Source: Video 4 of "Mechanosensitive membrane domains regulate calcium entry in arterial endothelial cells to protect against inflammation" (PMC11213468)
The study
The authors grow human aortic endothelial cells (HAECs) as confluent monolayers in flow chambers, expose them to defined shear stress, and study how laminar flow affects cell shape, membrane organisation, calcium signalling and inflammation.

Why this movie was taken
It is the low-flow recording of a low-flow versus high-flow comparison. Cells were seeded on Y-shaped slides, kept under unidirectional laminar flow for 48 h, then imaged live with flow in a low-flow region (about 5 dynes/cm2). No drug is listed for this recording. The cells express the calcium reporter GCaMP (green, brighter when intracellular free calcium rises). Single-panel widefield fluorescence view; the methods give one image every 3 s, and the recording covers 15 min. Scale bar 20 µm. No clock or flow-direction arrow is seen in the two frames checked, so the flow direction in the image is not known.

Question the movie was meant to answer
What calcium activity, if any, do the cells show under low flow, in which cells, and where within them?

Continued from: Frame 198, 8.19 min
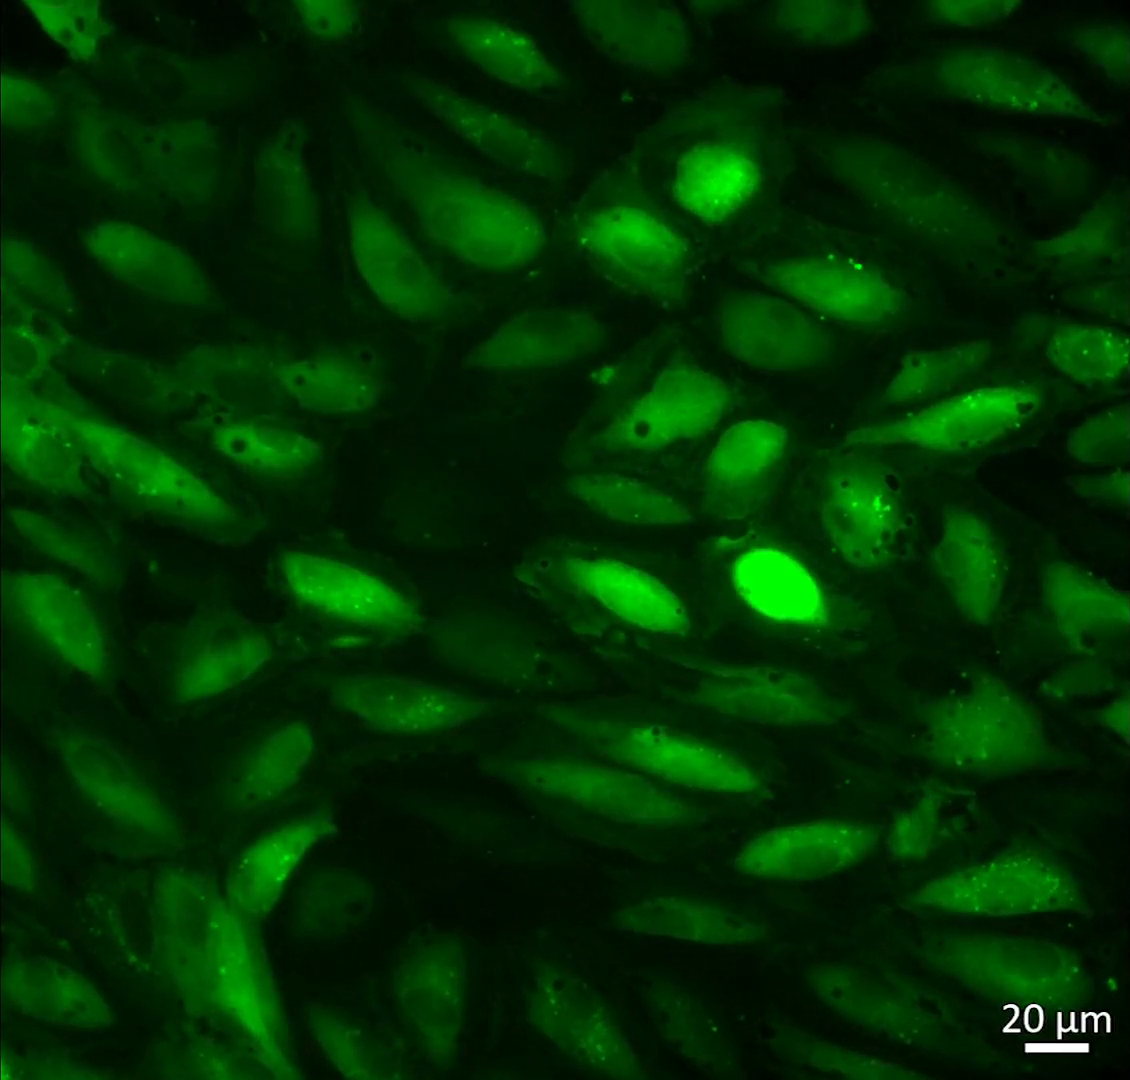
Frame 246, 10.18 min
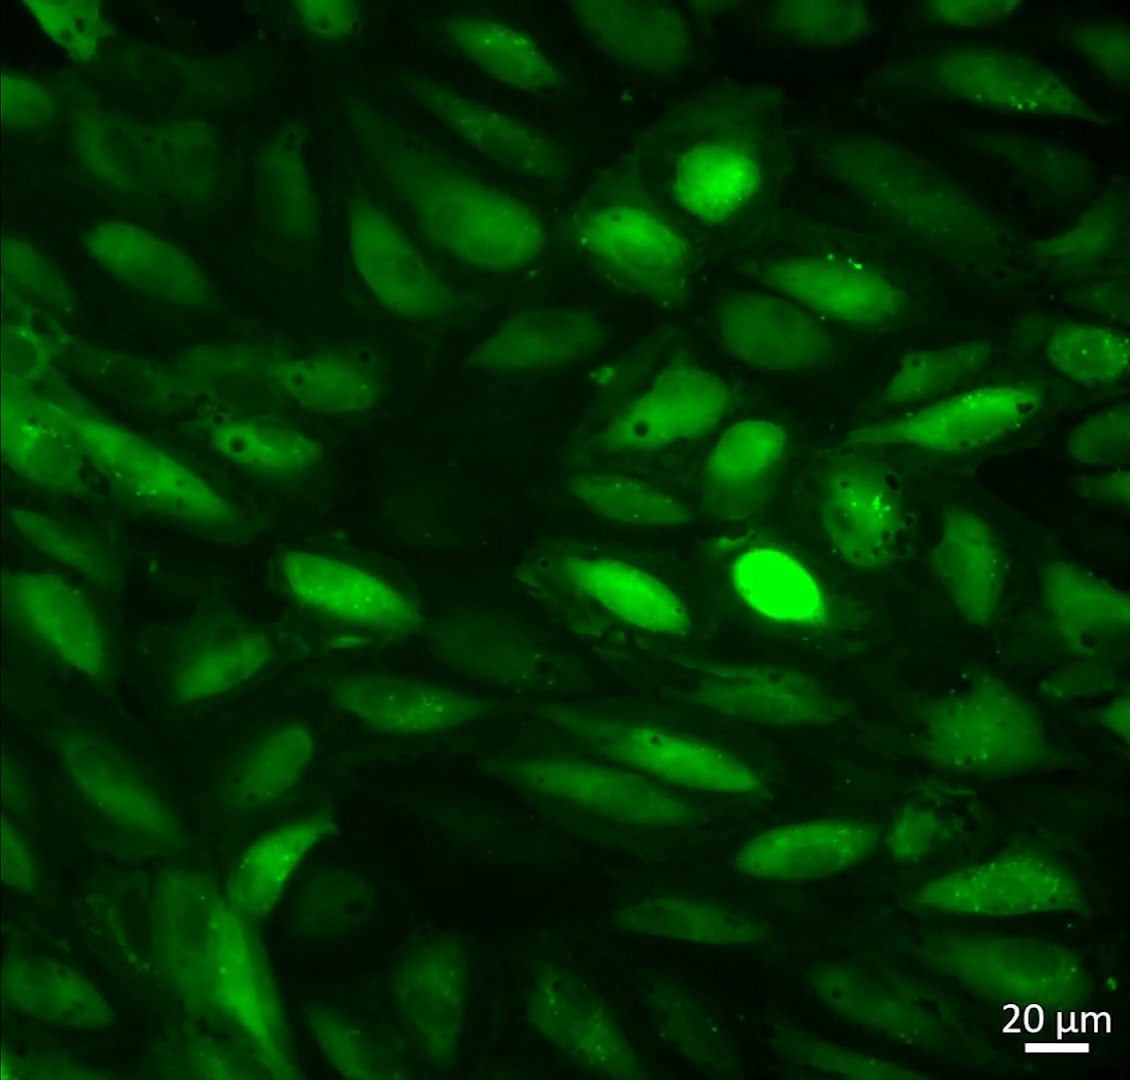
The monolayer stays at resting calcium for a further two minutes. No endothelial cell shows a GCaMP rise and fall beyond flicker, no pole lights up, and the edge cell that fired near 2.2 min does not visibly fire again. With one strong transient and a couple of faint local candidates in about ten minutes, signalling at this shear still looks rare and confined to small parts of single cells, although events shorter than the 15 s between images could be missed. The saturated cell is just as bright, so its state is long-lasting, whether from high reporter expression or sustained calcium loading.

The small ragged cell now draws its arm in: it keeps a broad arm to about 9 min, then shortens it within about 15 s and stays compact to the end, while the faint fringe beside it persists. Its extension was therefore reversible too. Repeated actin-driven protrusion and actomyosin retraction could explain this, but so could a loosely attached cell or remnant moving in the flow. Neighbours hold their shape and calcium beside it, so it does not appear to be signalling to them.

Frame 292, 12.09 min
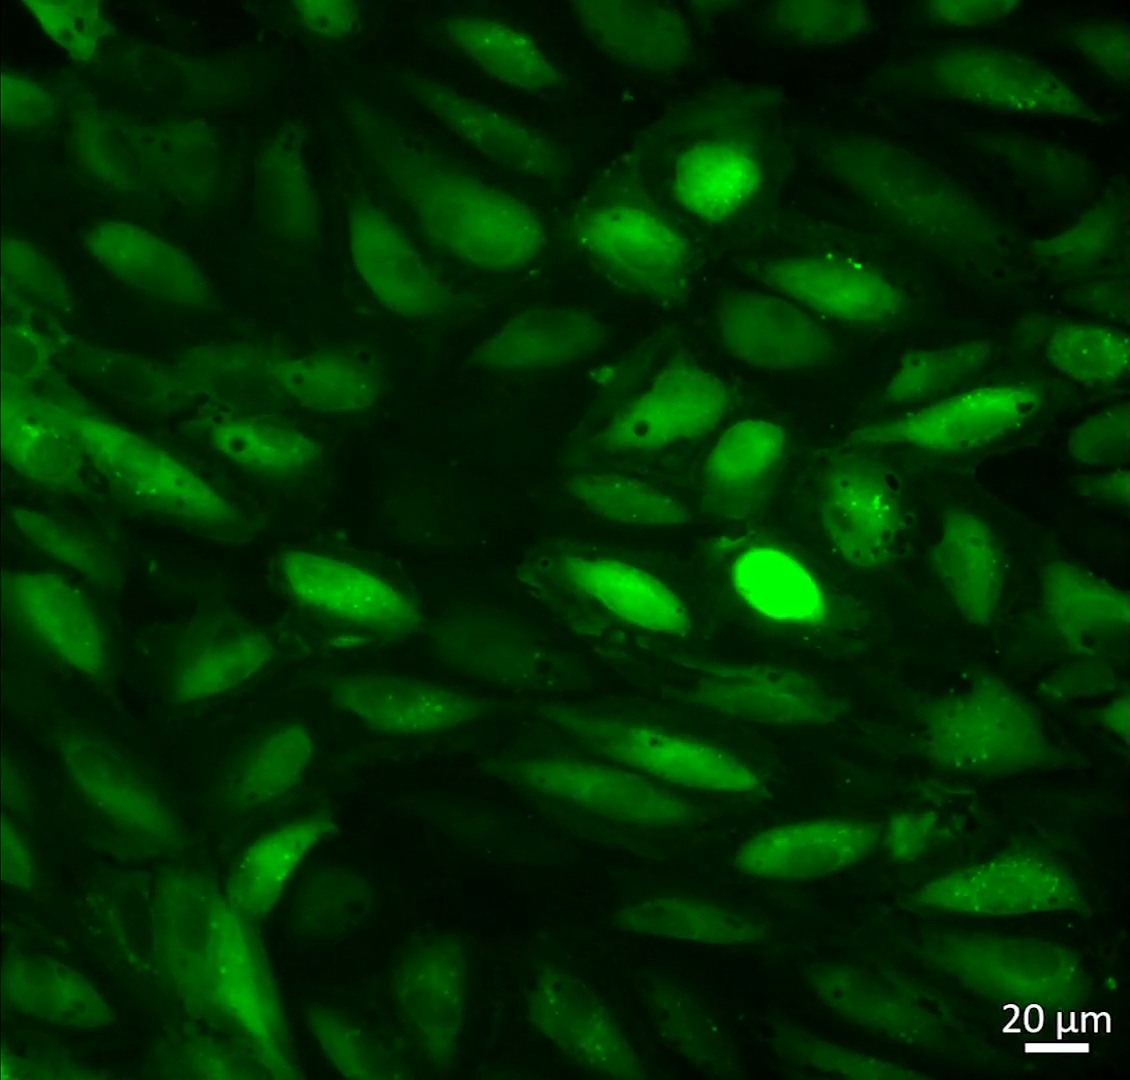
The monolayer holds its resting calcium for another two minutes: no cell's GCaMP signal rises and falls beyond flicker, no pole brightens, and the edge cell that fired near 2.2 min stays dim. In about twelve minutes there has been one strong transient and a couple of faint local candidates, so signalling at about 5 dynes/cm2 still looks sparse and local, with events shorter than the 15 s between images possibly missed.

The spindle cells keep their puncta at nearly the same positions and brightness while their faint, thin margins shift slightly, probably by ruffling. Such lasting spots fit lysosomes or reporter aggregates rather than calcium puffs.

The small ragged cell stays mostly compact, with only short lobes that change slightly, and the faint fringe beside it persists to the end. Slow protrusion and retraction or passive movement in the flow could both produce this, and the neighbouring cells still show no calcium response.

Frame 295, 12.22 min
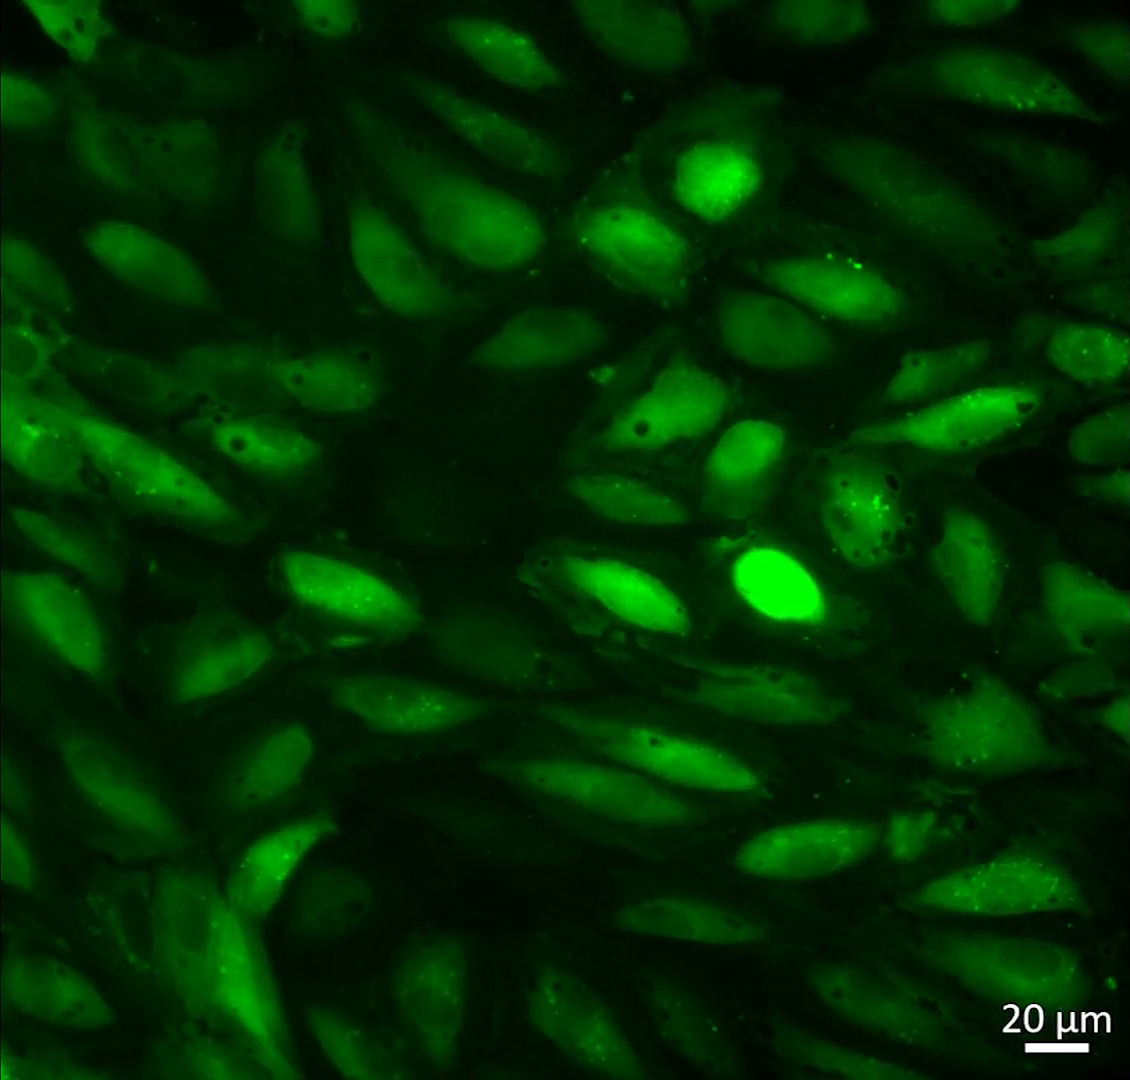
The monolayer does not visibly change its calcium over these eight seconds. No endothelial cell's GCaMP signal rises beyond flicker, no pole lights up, and the saturated cell and its dimmer neighbours keep their relative brightness. With entry and release still apparently matched by the pumps, this short interval adds no further transient, but it says little about how often the cells fire.

The thin, irregular cell beside the saturated one keeps its folds and its signal unchanged, so its margin is not measurably ruffling on this timescale. The vacuole-rich cell nearby keeps its dark holes and bright perinuclear cluster in place, as expected of lasting compartments or reporter aggregates rather than calcium puffs.

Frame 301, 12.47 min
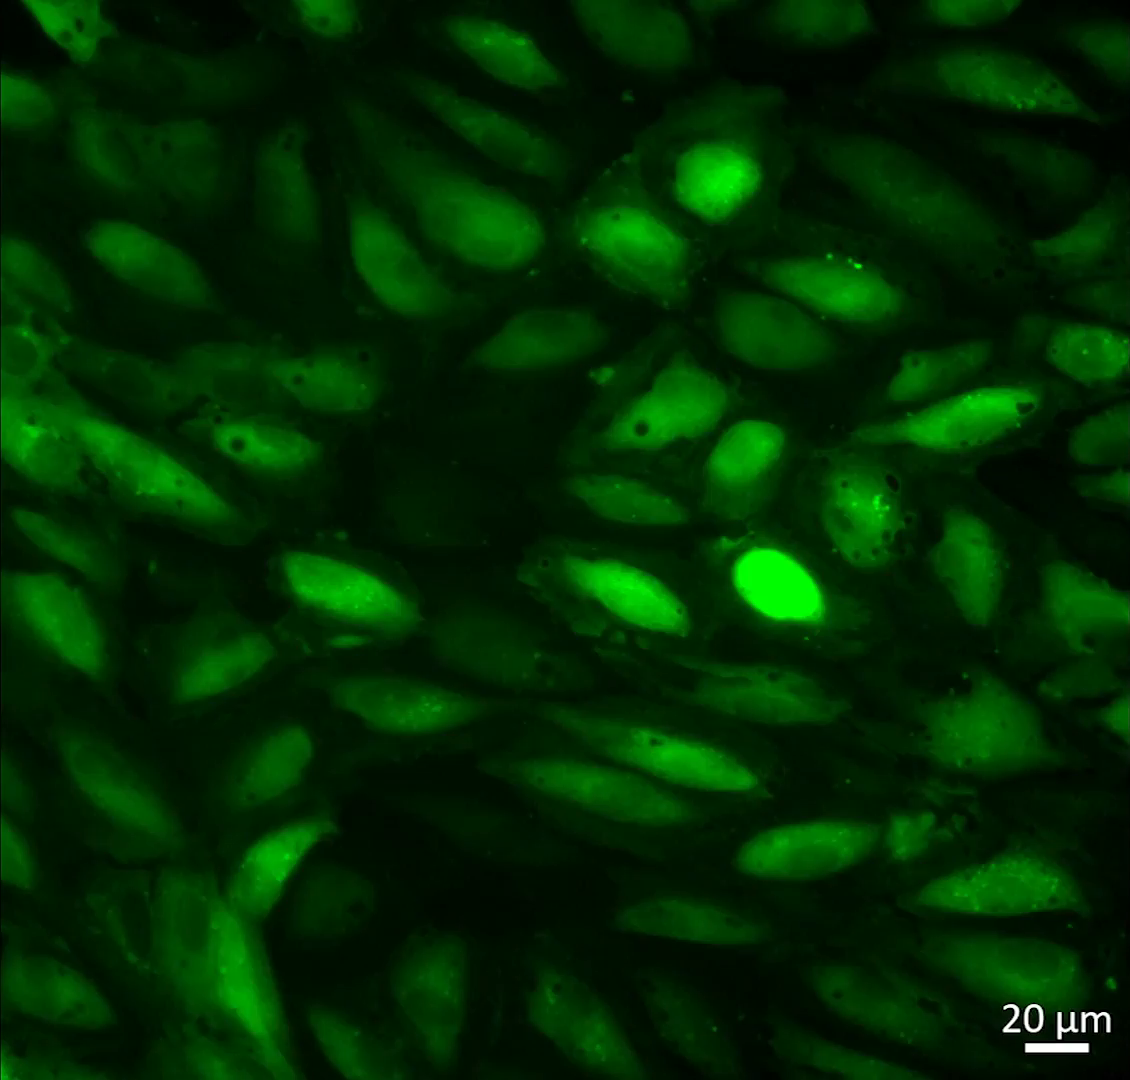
The endothelial monolayer stays at resting calcium for another 15 s. No cell's GCaMP signal rises beyond flicker, no pole brightens and nothing passes between neighbours, so this stretch adds no further transient.

What differs is the thin cell periphery. Between a puncta-bearing spindle cell and its neighbour, small folds at the faint margin have a new arrangement, and a second tiny swelling stands beside an existing one just beyond the spindle cell's opposite margin, while both cell bodies keep their outline and brightness. This is probably actin-driven ruffling or small blebs, although flow could also be moving loose membrane. The stored picture is fully refreshed here, so slow shifts over the preceding minutes may show all at once. Because only these small features change, a calcium signal feeding into the cell bodies is unlikely.

The puncta in the spindle cell and in the cell below it look slightly softer together, which the same refresh explains better than loss of vesicles or a calcium change. Their persistence in place still favours lysosomes or reporter aggregates.

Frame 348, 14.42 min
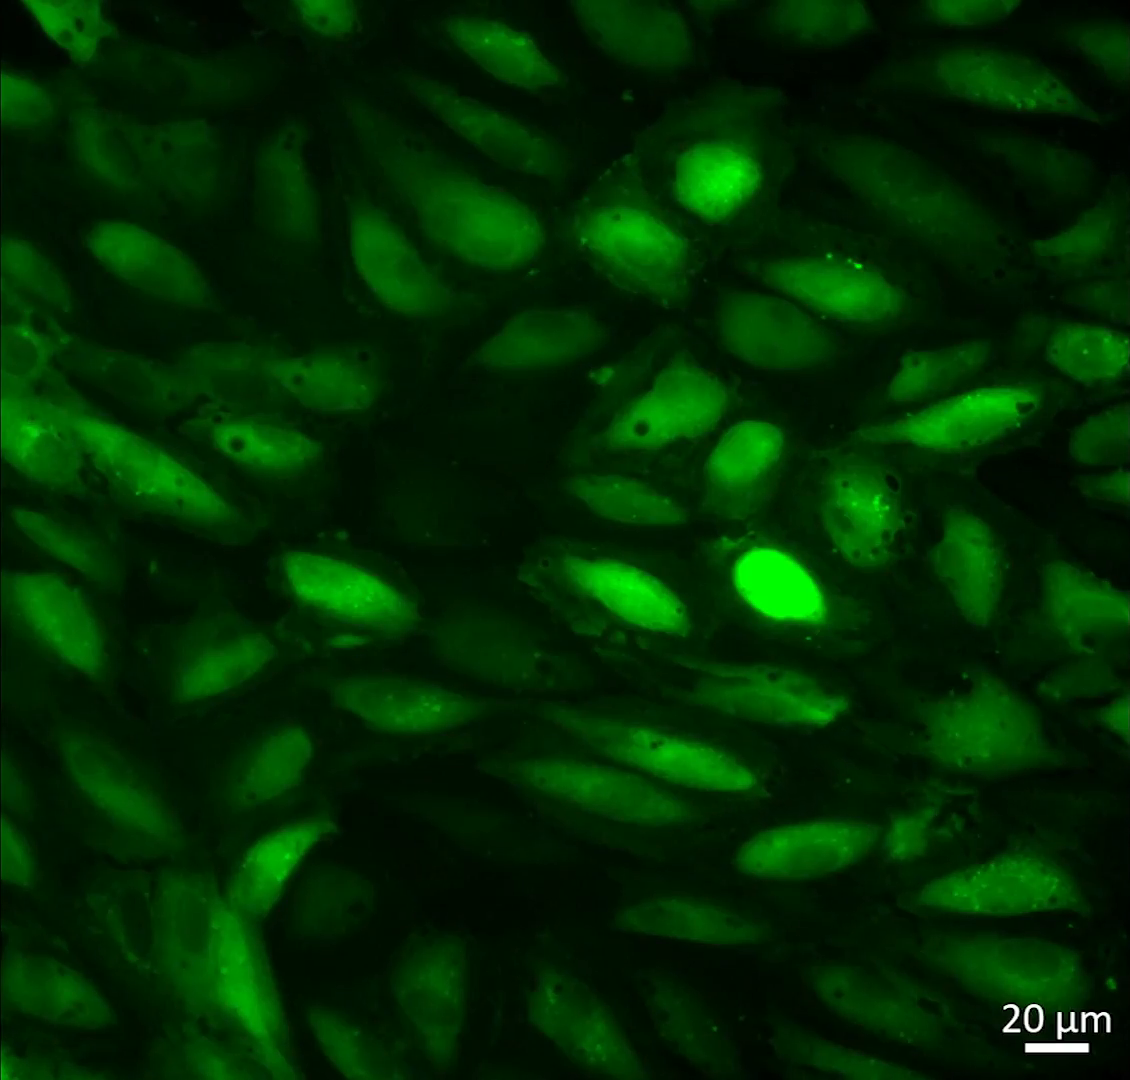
The thin, irregular endothelial cell beside the saturated one now has a locally raised GCaMP signal at one end, the second strong local signal in this recording. That end starts to brighten at about 13.0 min, roughly doubles by 13.25 min and stays bright to 14.4 min. The body brightens only slightly and the opposite end stays at its resting level. Adjoining cells hold their levels, so nothing spreads between them.

A sustained local calcium source, from membrane channels or ER release, could hold such a gradient against the pumps. Unlike the edge cell's signal, which was gone in the next image about 15 s later, this one lasts over a minute without a clear fall, although repeated short bursts sampled every 15 s could look continuous. The bright end also has a sharp, folded margin, so ruffling or retraction may have thickened it and piled up reporter; both could occur together. A fall in signal without a change in shape would favour calcium. The raised end lies opposite to the end that fired in the edge cell, so the two do not share one obvious polarity. Elsewhere the monolayer stays at rest, so signalling remains sparse.

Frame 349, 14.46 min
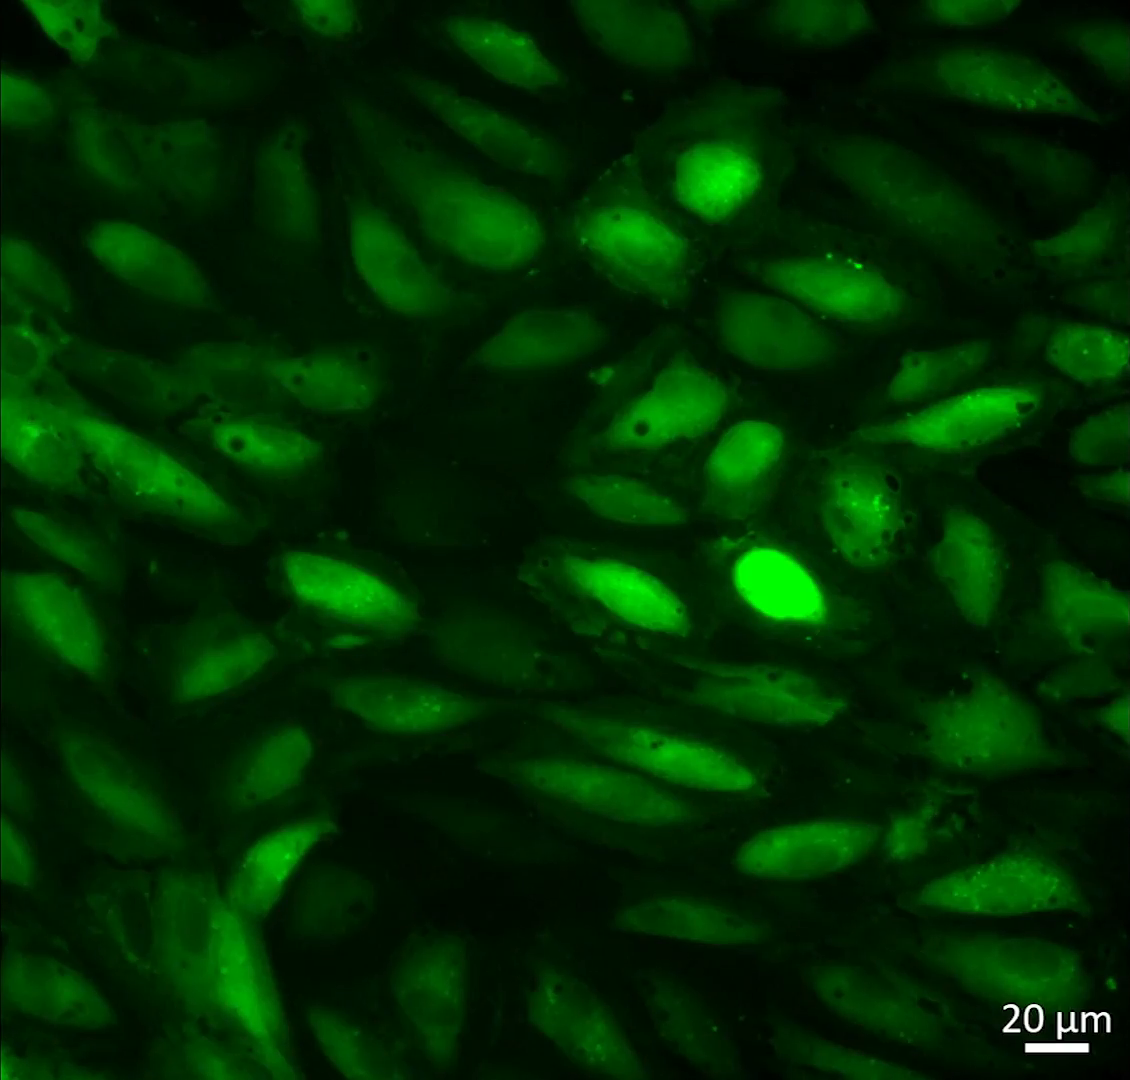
The thin, irregular endothelial cell has begun to end its local calcium signal: GCaMP at its bright end loses more than half of its excess by the next image, about 15 s after the last, but is still above its resting level. That end keeps essentially the same notched, folded outline, so the fall without a matching shape change favours free calcium over reporter piled up by ruffling or retraction, although a subtle change in thickness cannot be excluded. The rest of the cell does not brighten as the end dims, so no wave is seen travelling inward.

The source has probably closed or weakened, letting buffering, diffusion and pumping by SERCA and the plasma membrane clear a small volume. Neighbours hold their resting levels, so this signal, like the edge cell's, stays at one end of one cell.

